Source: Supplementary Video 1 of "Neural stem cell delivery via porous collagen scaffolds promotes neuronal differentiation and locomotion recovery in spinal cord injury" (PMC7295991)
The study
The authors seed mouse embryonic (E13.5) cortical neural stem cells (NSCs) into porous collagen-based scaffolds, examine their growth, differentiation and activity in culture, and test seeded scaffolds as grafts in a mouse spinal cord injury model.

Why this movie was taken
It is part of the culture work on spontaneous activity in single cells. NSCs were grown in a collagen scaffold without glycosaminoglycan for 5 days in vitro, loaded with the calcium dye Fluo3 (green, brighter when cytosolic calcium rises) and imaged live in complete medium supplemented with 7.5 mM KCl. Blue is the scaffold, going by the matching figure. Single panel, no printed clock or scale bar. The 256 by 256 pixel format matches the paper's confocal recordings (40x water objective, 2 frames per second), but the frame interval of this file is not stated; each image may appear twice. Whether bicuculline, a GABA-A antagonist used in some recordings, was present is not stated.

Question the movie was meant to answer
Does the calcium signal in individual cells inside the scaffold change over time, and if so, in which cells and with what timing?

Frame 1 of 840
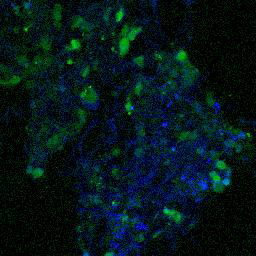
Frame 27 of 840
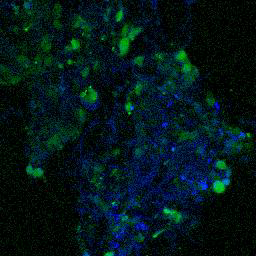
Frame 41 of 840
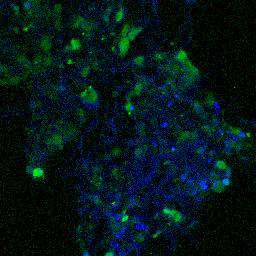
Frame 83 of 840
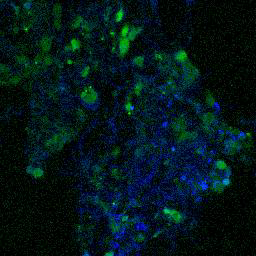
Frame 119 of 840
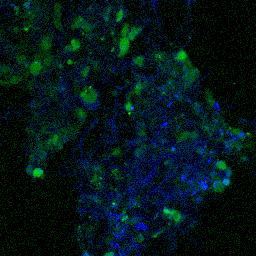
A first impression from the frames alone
A faster cell catches up with its slower neighbour, then stops overtaking and holds a delay of about 20 frames. Seen: lowest-cell peaks near 25, 129, 229, 339, 433, 535, 639 and 745; inner-cell peaks near 97, 187, 269, 366, 471, 553, 659 and 765. The delay falls 72, 58, 40, about 28, 38, then stays at 18-20 for three cycles. Early inner-cell intervals (90, 82) are shorter than the neighbour's (about 103); the last two (106, 106) match it. Inference: independent clocks should have kept drifting and let the inner cell pass. Slowing to match would suggest weak locking, with the inner cell held back rather than triggered. Gap junctions, released ATP or shared extracellular potassium could do this. Three locked cycles, with scatter of 10-20 frames in each cell, do not exclude chance. The upper neighbour stays steady, so any coupling would be selective.

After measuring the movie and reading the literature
Two neighbouring calcium clocks align, coupling unproven
In one pair of touching cells, the gap between their repeated calcium flashes shrank and then stayed at about 10 seconds for the last three of eight cycles, but with so few cycles this cannot be told apart from two independent, irregular clocks that happened to line up.

At the rim of a cell-rich part of the scaffold, a large round cell and a smaller cell touching it both show repeated all-or-none calcium rises. The reader's timing is right: all 16 peaks fall within 2 frames of those listed. The delay from the large cell to the inner one runs 74, 58, 41, 30, 38, 19, 20, 20 frames, stable in the last 3 of 8 cycles. Fig. 3e sets one file frame at about 0.5 s, so periods are near 51 and 48 s and the final delay near 10 s. No images repeat and bleed-through is not visible.

'Fast, then slowed to match' is too tidy. The inner intervals are 95, 88, 83, 99, 104, 81, 107, 105 frames, with the shortest just before the stable stretch. But the last two are the longest of eight (P = 0.036).

The decisive experiments (longer recording, coupling block, ablation) cannot be done here, so the cause is untested. The tests that can be done disagree. Against coupling: locking over the whole record is no better than shuffled (p = 0.59); ten near pairs in the field are not more locked than 110 far pairs; the dependence of interval on the neighbour's phase (r = 0.75) is reached by independent clocks in 7-9%; and a run this stable occurs somewhere in 4-9% of surrogates. For coupling: predicted only from earlier intervals, two successive steps this small occur in 0.65%, and the inner cell should have passed in 56%. Only 1 of 27 distant pairs of similar long period shows so tight a run. The stable window was picked after looking at many cells, which weakens these figures. Power is low, 12-28%, so a negative result says little. An earlier calculation that seemed to explain the final delay without coupling was circular and is withdrawn.

The source paper labels both cells as ROIs, plots only the large one, and suggests that contacts are needed for oscillation, without analysing timing between cells; its supplement adds nothing. Scattered calcium intervals are known, and so are gap-junction coupling of neurosphere cells and gap-junction-dependent synchrony in immature neurons.

My reading is two similar, noisy, independent clocks that happened to line up, about 72%, with weak locking of this one pair about 22%. The pattern is real, but one pair and three cycles cannot carry a claim of coupling.

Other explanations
1. Weak locking of the inner cell by the lowest cell (gap junctions, ATP or extracellular potassium): about 22%. For: contact, points e-h, r = 0.75 (in a simple coupling model the chance of this rises from 7% to 13-27%). Against: points a-d; no visible response to the neighbour's event. Weak coupling in that model does not make three delays within 2 frames more likely (1.1-1.6% at every strength, including none), because the cell's own scatter remains, so the tightness favours coupling only if coupling also reduces scatter. Not excluded. The chemical route is untested.
2. A real slowing of the inner cell unrelated to its neighbour: about 5%. For: P = 0.036 for the last two intervals. Against: the interval before was the shortest; no significant trend.
3. Bleed-through, drift or repeated frames: under 1%.
4. A drive shared by the whole field: under 1%; regular cells elsewhere keep periods from about 45 to 125 frames.

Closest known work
PMC7295991 (source, opened): same cells and movie; plots the lowest cell, no pair timing.
Nearest for the preferred reading: PMC2917103 (opened): calcium oscillations in several cell types, including spontaneous ones in astrocytes, are random spike sequences with scattered intervals. Same: irregular intervals. Differs: single cells, model and astrocyte data, no pairs; our two cells are much more regular (SD 5-11% of the mean) than the slope of 1 reported there.
Nearest for the coupling reading: PMC12607754 (opened): synchronised calcium oscillations (about 0.2 Hz) in human immature neurons, abolished by gap-junction blockers. Differs: global synchrony, potassium-channel blockade, about ten times faster, no two-cell lag.
PMC4602088 (opened): postnatal SVZ neurosphere cells are dye-coupled (100% incidence), so a route is plausible. Differs: age, and no calcium rhythm.
PMC8534573 (opened): spontaneous calcium oscillations in differentiating rat neural stem cells; no pair locking in the passages read.
PMC6299091, PMC3919711, PMC5845705 (abstracts only): coupled rhythms in other systems or models.
Left as new: only the description of one pair's delay over 8 cycles. The searches were few and limited to open PMC abstracts.

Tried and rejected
Shuffled and Gaussian surrogates; phase-dependence test with remote cells as controls; locking index against distance; permutation of late intervals; held-out prediction; event-triggered averages; recovery of the cut-off first inner event; power simulations. Withdrawn: the random-walk expectation of a check, because its mean was fitted to the same data. Limits: weaker automatic ROIs in a check include noise picks, so pair statistics used regular ones only, and some regions may sample one cell twice; the 79 far pairs mix fast and slow cells. Some held-out runs in a check have too few intervals for stable spread, so only their overtaking probabilities are used.

